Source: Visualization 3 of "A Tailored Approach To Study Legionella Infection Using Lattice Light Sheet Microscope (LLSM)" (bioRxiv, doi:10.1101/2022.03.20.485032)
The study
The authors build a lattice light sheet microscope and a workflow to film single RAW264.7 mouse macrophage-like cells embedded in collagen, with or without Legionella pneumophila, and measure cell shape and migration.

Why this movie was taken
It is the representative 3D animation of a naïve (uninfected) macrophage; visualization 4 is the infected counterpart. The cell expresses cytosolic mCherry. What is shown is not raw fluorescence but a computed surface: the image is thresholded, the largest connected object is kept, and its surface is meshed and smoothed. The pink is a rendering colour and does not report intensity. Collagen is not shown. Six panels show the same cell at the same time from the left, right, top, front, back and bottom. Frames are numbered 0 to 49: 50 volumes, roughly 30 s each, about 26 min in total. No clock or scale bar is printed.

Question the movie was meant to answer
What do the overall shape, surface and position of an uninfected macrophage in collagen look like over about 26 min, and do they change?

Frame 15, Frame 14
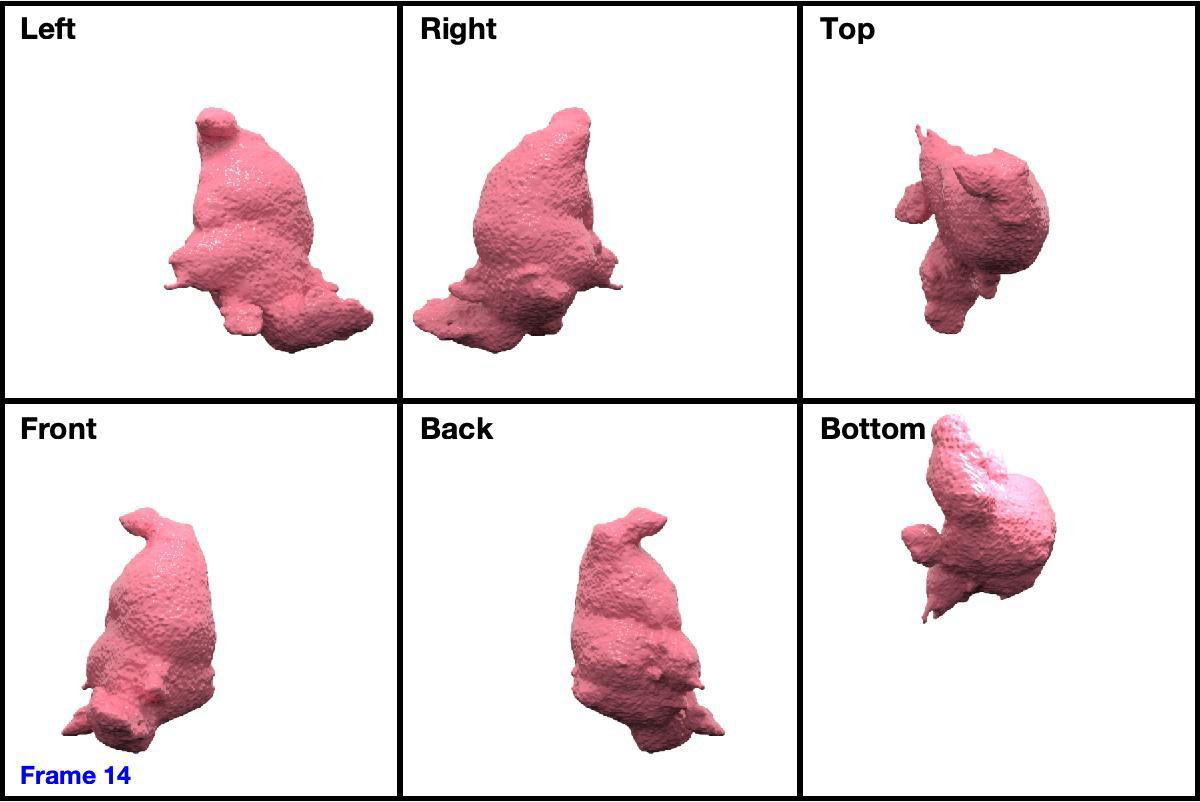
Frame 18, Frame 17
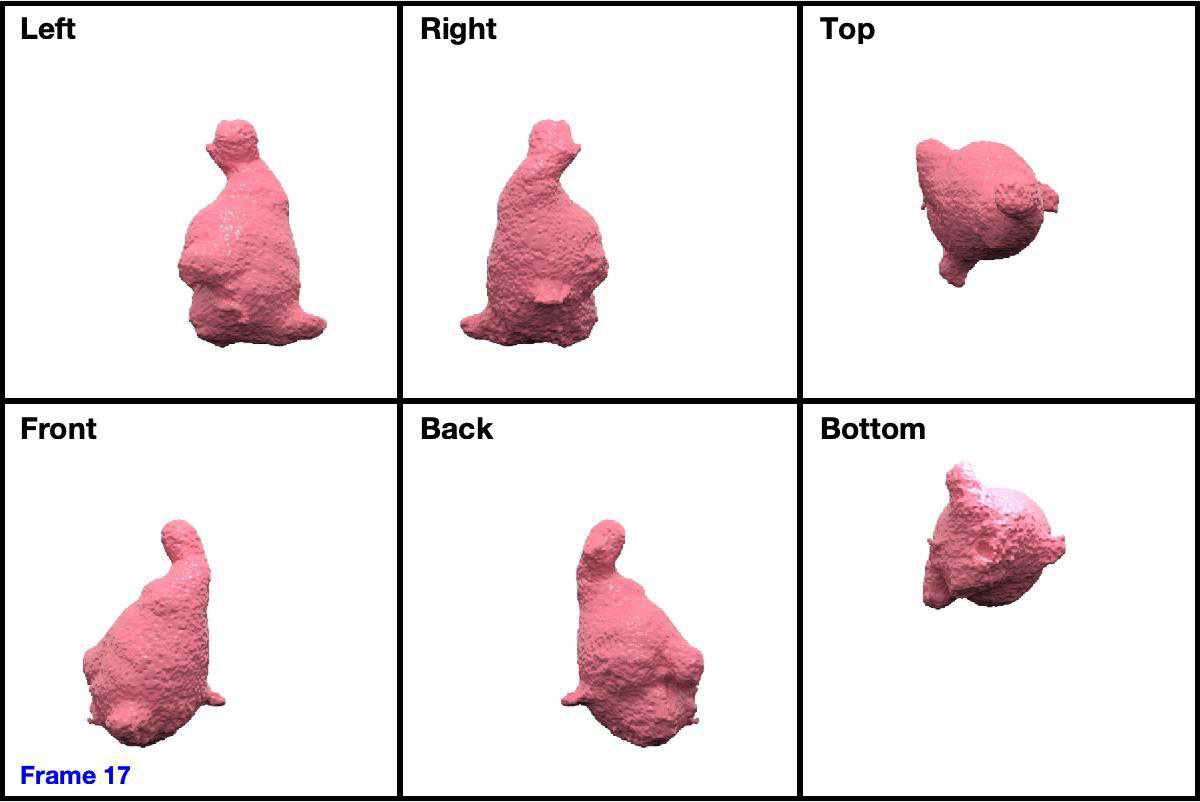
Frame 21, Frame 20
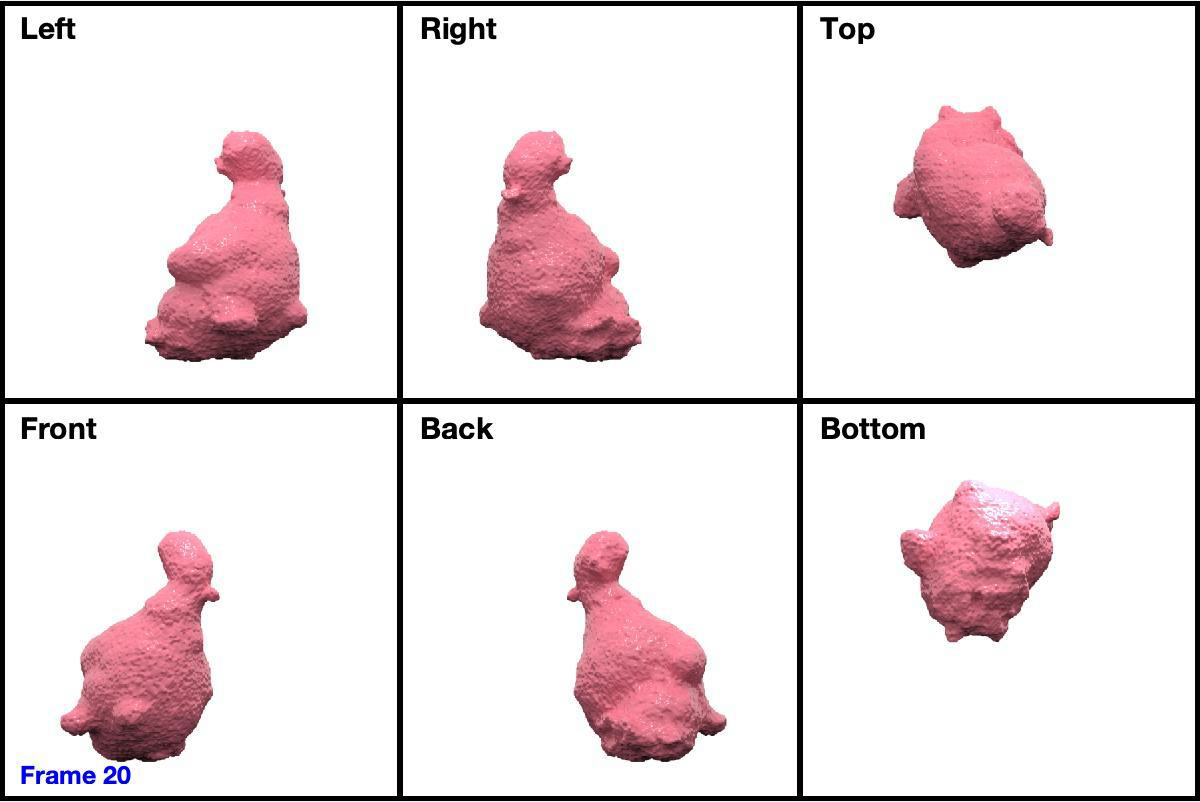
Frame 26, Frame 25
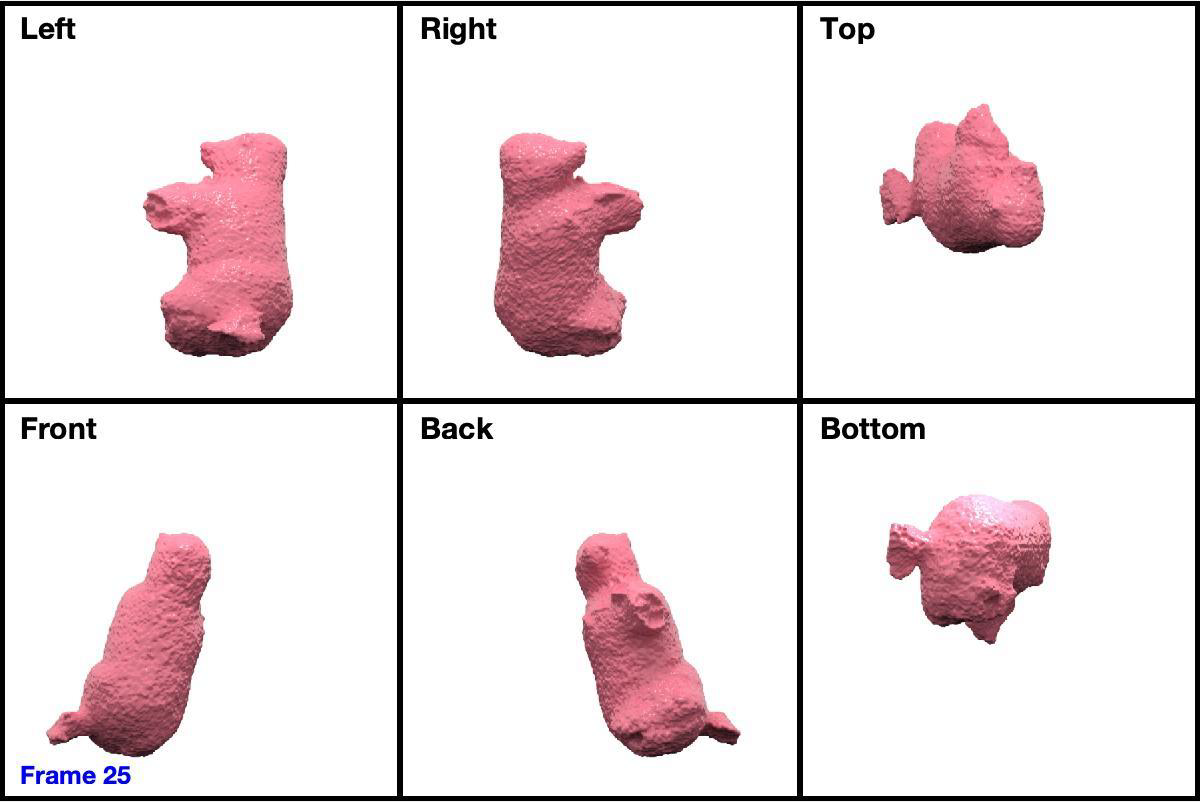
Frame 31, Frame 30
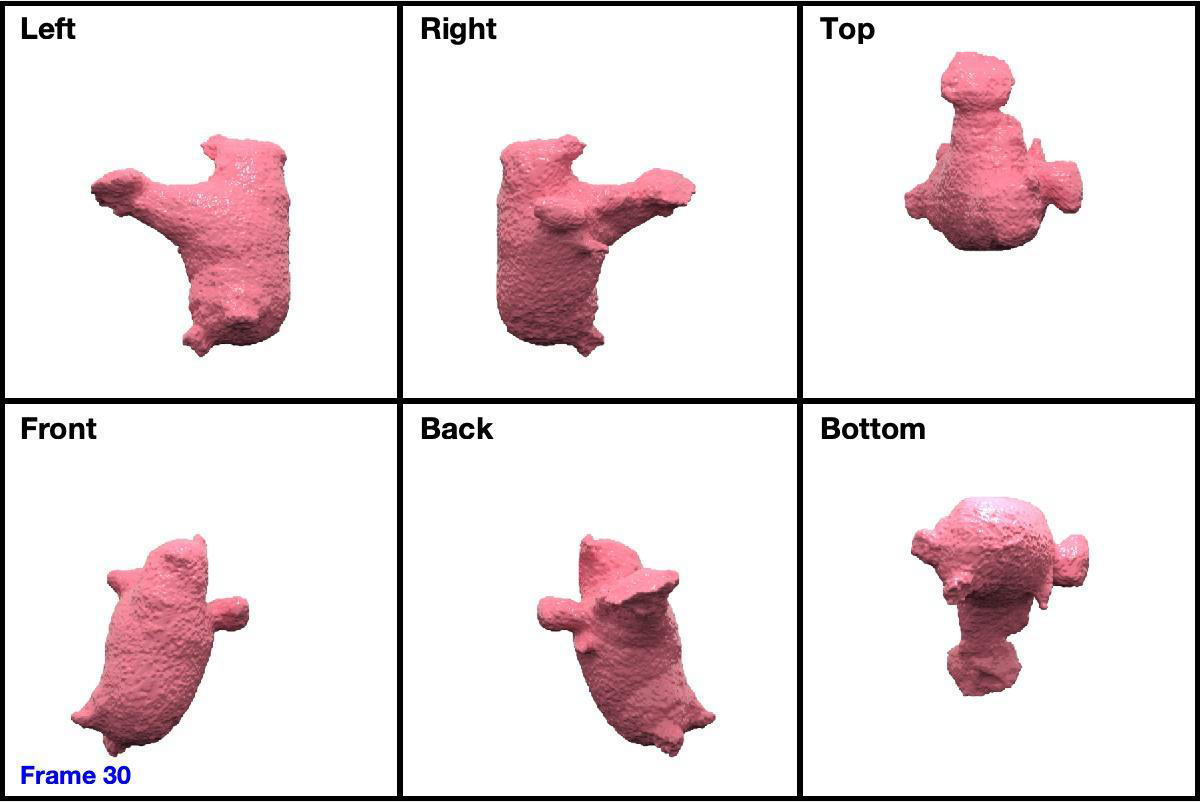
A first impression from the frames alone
The dominant side protrusion may circulate around the cell: front, left, back, right, then front again. Frames (file numbers; clock = number minus 1): the main side process points to the front at 15-17 and to the left at 19-21. It points to the back in the base at 21-24 and in the upper arm at 26-31. A right arm grows at 29-34, and a front wedge widens at 34-37. Seen from the top, this is close to one turn in about 10-11 min. The notes treat these as separate abandoned attempts and do not discuss their angular order. Established: travelling actin waves and circulating blebs ('circus movements') are known in other cells. Inference: a laterally propagating actin or cortical-weakness wave could make each new arm arise beside the last and explain why no front lasts. The main weakness is that left and back processes coexist at 26-31, and one turn could be chance.

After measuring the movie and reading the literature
Macrophage arms appear in turn, but don't circulate
One uninfected macrophage in collagen pushes out and withdraws several arms in different directions over about twelve minutes, but none of ten tracked arms moved around the cell and their order was not distinguishable from chance, so the shapes do not establish a circulating protrusion.

Does this uninfected macrophage pass its main protrusion around its body like a lighthouse beam? The evidence is one cell and ten arm events, with neither actin nor collagen shown, so only shape and order can be tested, not cause.

The arms the first reader named are largely real. From above, the cell reaches to the front around frames 15-18, left at 19-20, back-left at 23-25 and strongly to the back from 29. A right arm appears at 28-31 and a front process at 33-43.

They do not form one travelling process. Two to four protrusions coexist in all 24 frames. At the base, the order is front, left, back and then left again, a reversal where the turn should continue. From above, the back arm leads in 10 of 11 frames from 29 to 39, when the cycle should have moved on. None of ten tracked arms drifted at the 16 degrees per frame that a turn needs; five drifted each way. A synthetic circulating arm put through the same shape-correlation code was recovered.

Each new arm might still arise beside the last. The best uniform rotation fitted no better than shuffled arms (p = 0.26), a test that always found clean simulated turns but only 60% of those with three random arms in ten. A corrected lead-lag test between neighbouring sides was also not significant in the window (p = 0.18-0.74), nor with sectors seen from above. An earlier version that gave very small p values had a faulty null and is withdrawn.

Some measurements lean the other way. The event fit favours the claimed direction over its opposite; three of four transitions of the greatest extent follow it; and one of nine windows gave p about 0.03, uncorrected. The lower third leans in the opposite direction. A loose bias therefore remains possible. The single infected cell showed no order, with few arms.

At frame 32 the long back arm ends in a flat plane, cut by the edge of the imaged or cropped volume; the paper describes cropping by hand-drawn regions.

The best explanation is ordinary exploratory behaviour (inference): arms extend and retract at several sites, hold their direction, and reuse back and left. A wave faster than 30 s cannot be excluded, but nothing here calls for one.

The paper defines a polarity vector but plots its amplitude, not its direction. Nearly random de novo pseudopods are known in Dictyostelium, and de novo pseudopods in neutrophil-like cells in collagen. The reported circulation is best read as a pattern made by choosing one arm per interval.

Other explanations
(a) Circulating actin or cortical-weakness wave, about 7%. For: front-left-back at the base over 15-25 is two steps in one sense; event fit 0.47 vs 0.19; 3 of 4 greatest-extent transitions. Against: 0 of 10 arms travel, reversal at 26, no order test significant in the window. A wave faster than 30 s cannot be tested.
(b) Whole-cell rotation, about 3%. Against: arms hold laboratory angle (back arm -25 deg in 15 frames, left arm +10 in 6).
(c) Reuse of a few matrix-set sites, about 35%, a sub-form of the best explanation. For: back and left recur. Untestable here: collagen not shown.
(d) Rendering or threshold artefact creating the arms, about 3%. Against: arms persist over frames and appear in several views. But frame 32 is clipped, and detached or thin parts can be lost.
(e) Ordered left-right pseudopod splitting, about 5%. Against: successive arms mostly arise far apart.

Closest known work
PMC2668753 (opened, passages): about 2000 Dictyostelium pseudopods; de novo ones arise where there was no recent activity, in nearly random directions, without right/left bias. Same: new arms without rotational order. Differs: organism, far larger sample.
PMC5614560 (opened, passages): lattice light-sheet renderings of HL-60 cells in collagen, pseudopods formed de novo from the cell body. Same setting and method; different cell type.
PMC3305346 (abstract only): curvature waves along alternating sides, front to back, not around the axis.
PMC10202956 (abstract opening only): wave-like podosome dynamics, a different structure.
PMC9337749 (opened, word search): no match for circus, circumferential or rotation.
Left as new: nothing established.

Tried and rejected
Net-angle permutation: window p 0.2-0.3; set aside for low power and sign ambiguity near 180 deg; whole-movie p 0.05-0.33 over six settings.
Lead-lag test of a check reported p = 0.001-0.004 in the window, in opposite senses for greatest extent and lower third, and p below 0.001 for greatest extent over the whole movie: withdrawn. Its null redrew shifts for each lag, which averaged the null and made p too small. With the null fixed these are p = 0.20, 0.18 and 0.15; its power figure was likewise replaced.
First-harmonic net rotation: sign unstable.
A 3D mesh could not be recovered, so height bands from Front and Left silhouettes were used.

